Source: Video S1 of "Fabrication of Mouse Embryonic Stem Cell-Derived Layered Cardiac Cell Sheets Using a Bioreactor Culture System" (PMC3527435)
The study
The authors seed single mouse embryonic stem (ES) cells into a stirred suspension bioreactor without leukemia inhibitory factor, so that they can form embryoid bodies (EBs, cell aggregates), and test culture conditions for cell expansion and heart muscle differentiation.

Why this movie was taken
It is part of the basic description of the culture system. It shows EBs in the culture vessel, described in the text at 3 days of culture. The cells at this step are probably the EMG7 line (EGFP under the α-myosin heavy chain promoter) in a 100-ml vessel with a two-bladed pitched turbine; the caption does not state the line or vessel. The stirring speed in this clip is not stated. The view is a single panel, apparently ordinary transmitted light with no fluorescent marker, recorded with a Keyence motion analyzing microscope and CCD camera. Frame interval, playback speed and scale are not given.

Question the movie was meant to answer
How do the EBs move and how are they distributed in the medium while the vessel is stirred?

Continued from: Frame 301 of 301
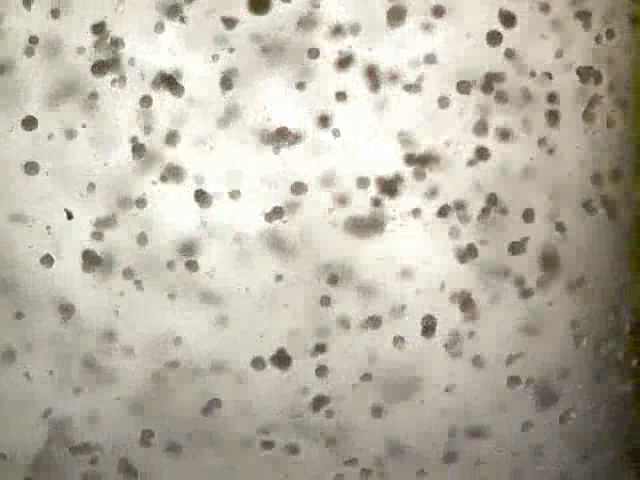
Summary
By about day 3, mouse ES cells seeded singly without leukemia inhibitory factor have built many separate embryoid bodies (EBs). In other work, E-cadherin mediates both cell-cell and EB-EB contact (PMC2944850). Moving medium suspends the EBs and probably helps supply oxygen and nutrients, but its shear can limit attachment. Times are frame numbers because the frame interval is not given; only 153 of the 301 frames are new images, so pace is given per new image.

The main change is a steady slowing. The mean sideways drift falls about threefold, from about 19 to 6.5 pixels per new image, or from roughly 1.6 to 0.5 typical EB widths. Vertical motion reverses over the same time: about three quarters of moving EBs sink in frames 20–91, the balance tips around frames 128–147, and about three quarters or more rise after frame 204. In between, frames 101–109 show an arch, with EBs rising near the wall and sinking farther in. Around frame 185 even a large round EB climbs. In frames 243–301, most EBs rise, while some far from the wall sink or almost stall.

Several lobed EBs tumble intact, as firm adhesion predicts, but most encounters end in separation, and parts of the horseshoe's outline prove separable (frames 271–301). No fusion is proven.

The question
The movie answers this partly. EBs are carried passively across the view, away from the visible wall, while rising, sinking or tumbling according to local flow. In side view this drift is probably mostly swirl around the vessel rather than true travel toward its centre. Size hardly predicts which EBs sink relative to their neighbours, so current outweighs settling. EBs stay dispersed across the field, at all heights and through many depths, with sharp and blurred EBs together in frames 1, 101, 185, 265 and 301. No settled layer appears, even after the drift has slowed.

Real speeds cannot be measured without scale or frame interval, and an apparent surge near frames 75–79 comes only from fewer repeated frames. One projected region near the wall cannot show whether EBs are even throughout the vessel or settle on its floor.

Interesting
1. The drift weakens steadily while EBs stay aloft. The impeller may have been slowed or stopped, leaving the swirl to decay, or the circulation may wander slowly. A changed recording rate alone fits poorly, because vertical speed did not fall in proportion and its direction reversed. I am confident of the slowing in the images, not of its cause. Filming with a logged impeller speed and a clock, through a deliberate stop, would separate these and show when EBs begin to settle.

2. Most close encounters are brief (frames 105–109, 231–243), and the horseshoe (frames 243–265) later sheds an apparent limb and a round end EB. Many such outlines are probably EBs overlapping at different depths; others may be weak links opened by shear. I am fairly sure they part, but unsure they touched. Mixing two differently labelled EB populations, imaging in stereo and adding E-cadherin staining would count true contacts and joins.

3. EBs travel at very different rates, and some low ones almost stall (frames 271–301). Uneven flow could give EBs different shear, oxygen and collision histories. In another stirred mouse ES cell culture, shear was proposed to keep some cells pluripotent during cardiac differentiation (PMC3260255), so this might add variation. I am confident of the differing apparent motion, but the consequences are speculative. Three-dimensional tracking with flow mapping, followed by size, hypoxia and cardiac-reporter measurements across stirring speeds, would test this.

